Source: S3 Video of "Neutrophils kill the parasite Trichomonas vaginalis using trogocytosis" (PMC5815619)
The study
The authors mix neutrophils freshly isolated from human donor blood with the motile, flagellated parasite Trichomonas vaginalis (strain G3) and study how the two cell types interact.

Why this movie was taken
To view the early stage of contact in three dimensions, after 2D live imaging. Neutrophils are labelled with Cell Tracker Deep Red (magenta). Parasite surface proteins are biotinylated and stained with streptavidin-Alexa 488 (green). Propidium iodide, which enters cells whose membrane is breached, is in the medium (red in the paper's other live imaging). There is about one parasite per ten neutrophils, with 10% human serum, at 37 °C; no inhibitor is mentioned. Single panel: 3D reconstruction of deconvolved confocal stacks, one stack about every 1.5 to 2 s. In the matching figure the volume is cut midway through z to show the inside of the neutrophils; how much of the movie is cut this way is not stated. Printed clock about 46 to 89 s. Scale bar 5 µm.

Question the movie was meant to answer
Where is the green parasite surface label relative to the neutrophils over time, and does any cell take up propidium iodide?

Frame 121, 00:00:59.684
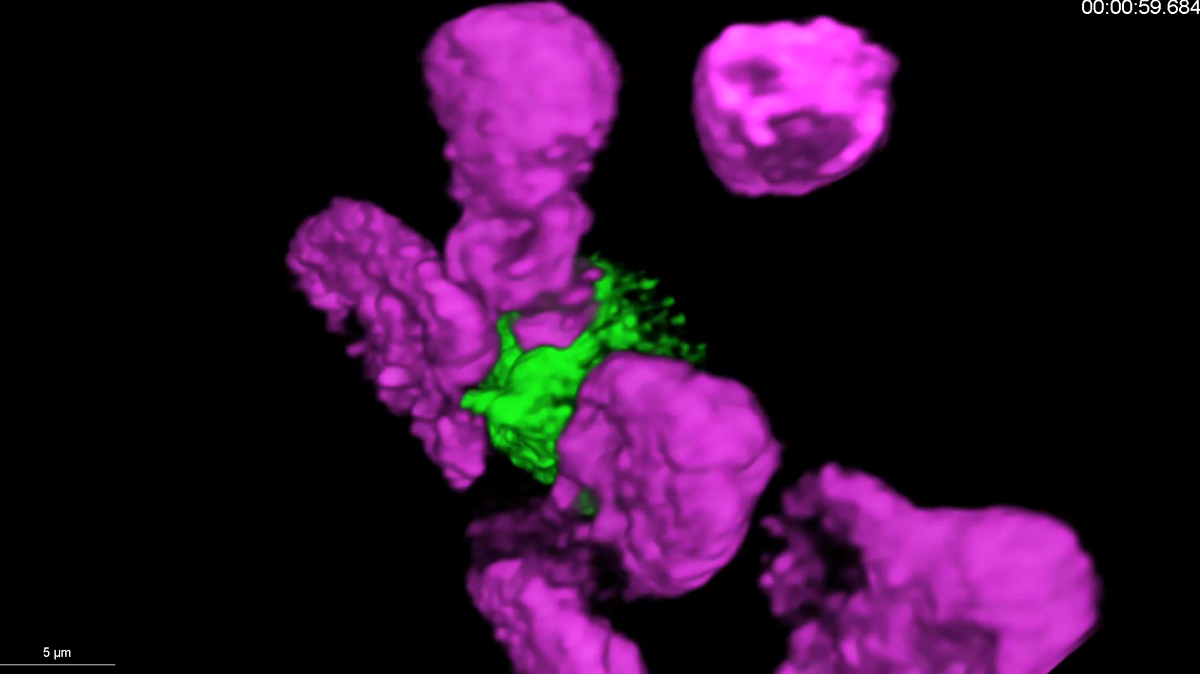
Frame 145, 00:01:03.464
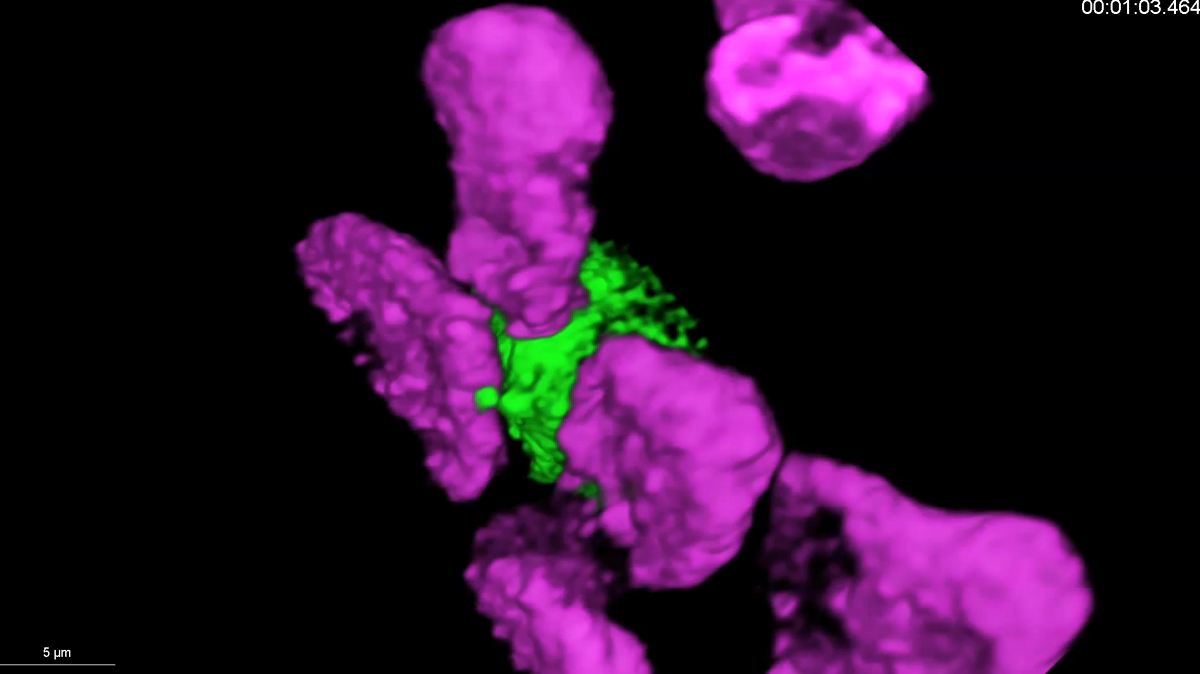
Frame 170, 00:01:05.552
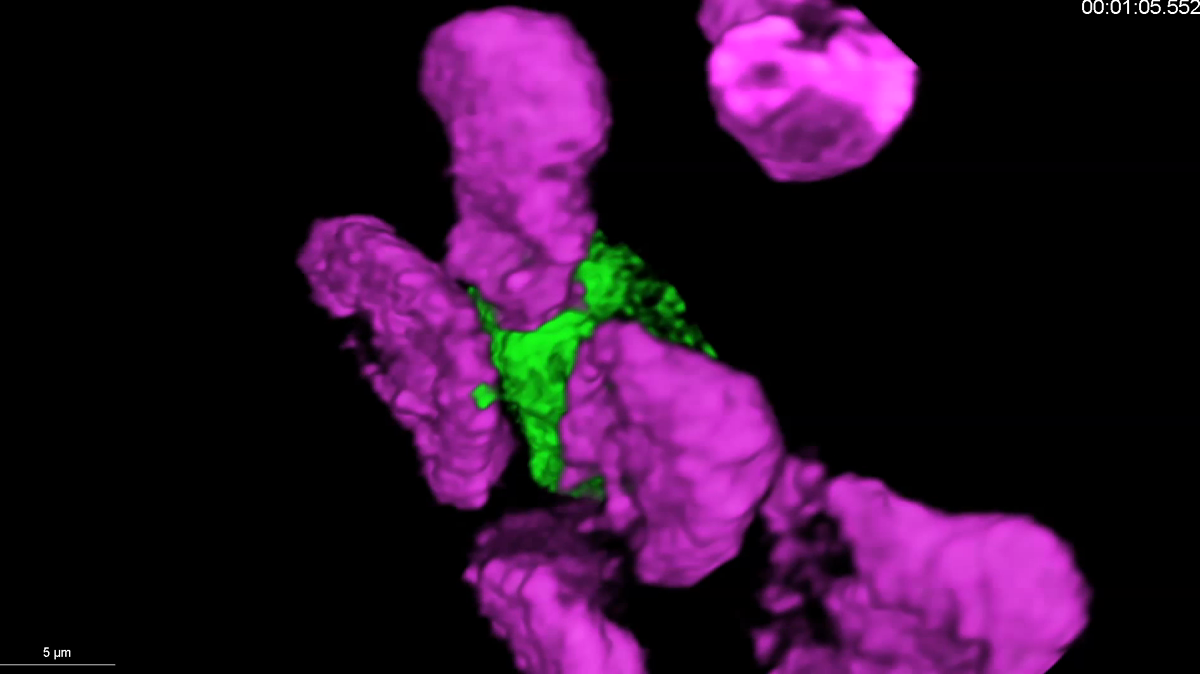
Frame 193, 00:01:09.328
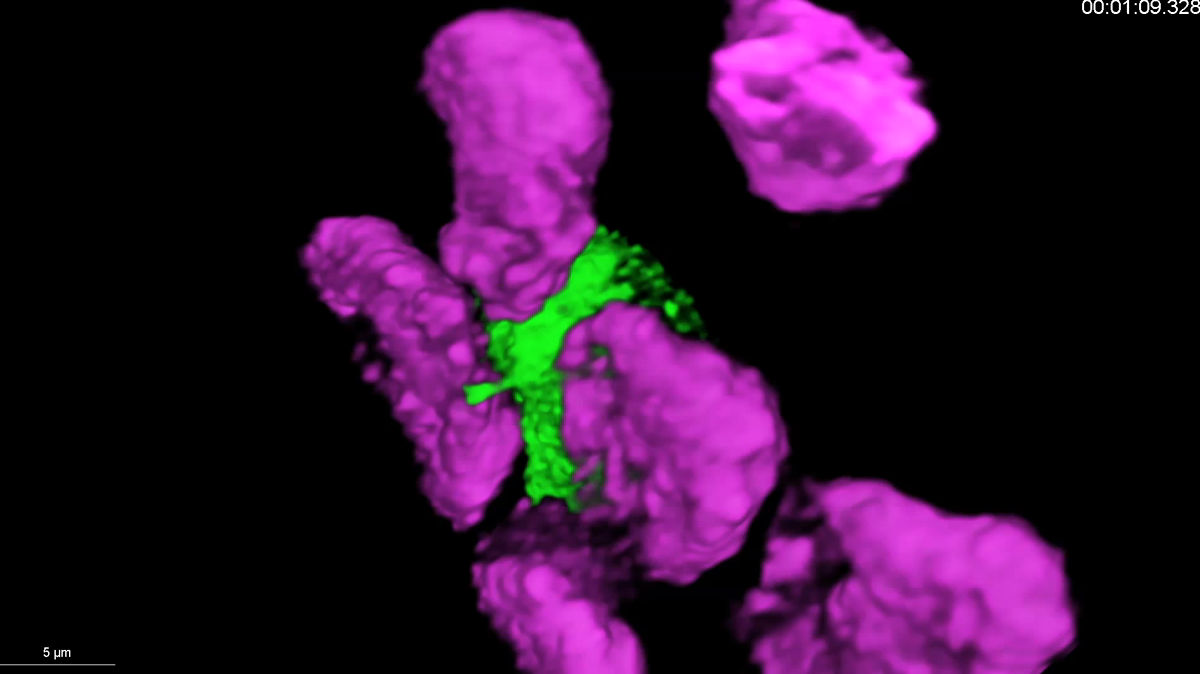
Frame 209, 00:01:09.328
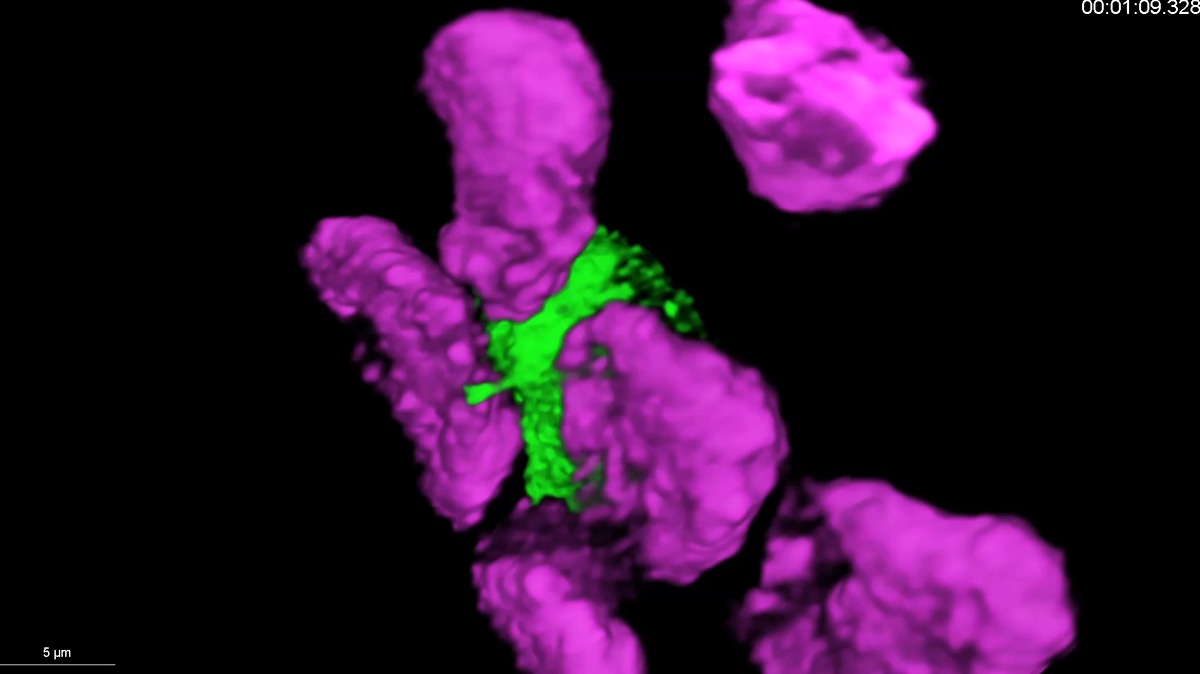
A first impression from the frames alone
One tether of parasite surface goes from point to bead to stalk to covered bead at a nearly fixed contact in about 25 s. Seen: a labelled point (60 s) becomes a bead (63 s), then a roughly 2 µm stalk (69 s). It shortens and reshapes (73-77 s), loses its exposed neck (79 s), and fades to a dot inside the cell outline (81-85 s). The tip barely moves on the neutrophil throughout. Known: trogocytosis needs grip, pulling, closure and scission. Inference: the neutrophil may hold with a fixed adhesion and cover the neck before cutting, instead of pulling until the tether snaps. Thickening and shortening before coverage suggests fluctuating tension, or a parasite swinging on a fixed anchor. A parasite-made projection held at its tip remains possible, and no cut is visible.

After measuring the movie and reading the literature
Neutrophil covers one parasite tether, seen once
In one of one event followed, a knob of parasite surface gripped by a neutrophil was drawn into a 2-micrometre stalk and then covered by the neutrophil; the knob first moved about 0.8 micrometre inward and only afterwards stayed still, and whether the stalk was cut cannot be seen in the movie.

Neutrophils kill Trichomonas vaginalis by taking bites of it, but how one bite forms is rarely followed. This movie follows one: 1 tether, 1 neutrophil, 1 parasite. Nothing here can be claimed for bites in general, and the tests that would decide mechanism (raw z-slices, actin, membrane dye, inhibitors) cannot be run.

The tether is real. The file has 23 true volumes about 1.9 s apart. A broad cone of parasite surface touches the left neutrophil by 54 s, earlier than the first reader noted. It is a bead by 63 s and a stalk of about 2.0 µm at 69 s, shortens to 1.6 µm at 73 s, and lengthens again.

The claim of a nearly fixed tip holds only in part. In the neutrophil's frame the tip first moves 0.9 µm outward with the parasite (54-63 s), then 0.7-0.8 µm inward (63-69 s), as pulling would give; the stalk base moves inward about 0.5 µm too. Only from 69 to 77 s is the tip still, within 0.1 µm of the cell edge, and within about 0.25 µm of the cell outline to 81 s, by a match that recovered an injected shift in 9 of 9 pairs. The surface just below drifts about 0.5 µm past the tip. Net over 27 s, the base recedes 1.75 µm and the tip 0.26 µm, so relative recession of the parasite accounts for most of the final length.

Covering is seen from 79 s, as magenta over neck and bead. A cut is not seen: the neck was also lost to view at 65-67 s and returned, and some bead signal returned at 85 s.

Fig 4E gives the only evidence on order. It shows a bead inside the clipped neutrophil at 1:20-1:22 with its stalk still continuous, and separated pieces at 1:30. I infer from times and layout that it is the same event seen from the other side, but this is by eye. If so, covering came before break-up.

The paper displays this late sequence but describes only rapid internalization. Its inhibitor result, few bites while parasites are still held, would suit cutting inside a sealed junction; that link is inference. Pulling followed by holding, a gripped flagellum or axostyle tip, and a rendering effect all remain open. S1 and S2 do not repeat the full sequence (0 of 2). Stretched or pinched bites are known in Entamoeba and macrophages. What is left as new is one measured time course.

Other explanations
(1) Pull, then hold and cover: about 35%, not excluded. For: 0.70-0.79 µm inward tip motion at 63-69 s. Against: base moves inward too; no inward motion at 69-77 s. (2) Parasite-made appendage (flagellum or axostyle tip) that is gripped and taken in: about 25%. For: labelled whips in the Jurkat control, a second thin strand in Fig 4E, authors mention flagellum bites. Against: begins as a broad cone of body surface. (3) Projection or rendering, a neutrophil lobe passing in front or a threshold hiding the neck: about 20% for the covering step. For: the reversible gap at 65-67 s and the partial return of bead signal at 84.9 s. Against: Fig 4E, if the same event, puts the bead inside the clipped cell. (4) Snap before covering: about 15%. Against: stalk continuous in Fig 4E at 1:20-1:22, if the same event. (5) Bleaching or repeated frames: rejected. These overlap and do not sum to one.

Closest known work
Nearest: PMC5815619 (opened; the source), Fig 4E, probably the same event; shows bead, stalk and separated pieces, and reports internalization. Left as new: the cone-to-stalk stage at 54-69 s, tip and base motion in the neutrophil's frame, and the suggested order of covering before break-up, all from 1 event. PMC12716991 (opened by passage): macrophages pinch off bites of about 1 µm at low target cortical tension; different phagocyte and target. PMC5524646 (opened by passage): Entamoeba takes live cells through narrow tunnels before trogosomes form; similar stretched geometry, but the amoeba eats. PMC3022012 (opened by passage): macrophages capture B-cell uropods, so target shape contributes; no stalk covering in the passages read. PMC12345268 (opened by passage): bites counted per T. vaginalis strain in fixed cells, no dynamics. PMC12869388: search opening only.

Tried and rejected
My first version said the stalk lengthens because the parasite recedes and not because the tip is hauled in; a check shows this is true net, but false for 63-69 s, so it was narrowed. 'Neck gone = cut' rejected (reversible gap). Phase correlation had no control and was dropped; a check replaced it with outline matching that recovers an injected shift. In a check the texture patch above the stalk gave erratic shifts, including one at the search limit, and the lower patch gave one near the limit before 69 s; these were not used. Automatic tips at 82.8, 86.7 and 88.6 s failed or jumped to the body. Bleaching and frame repetition rejected.

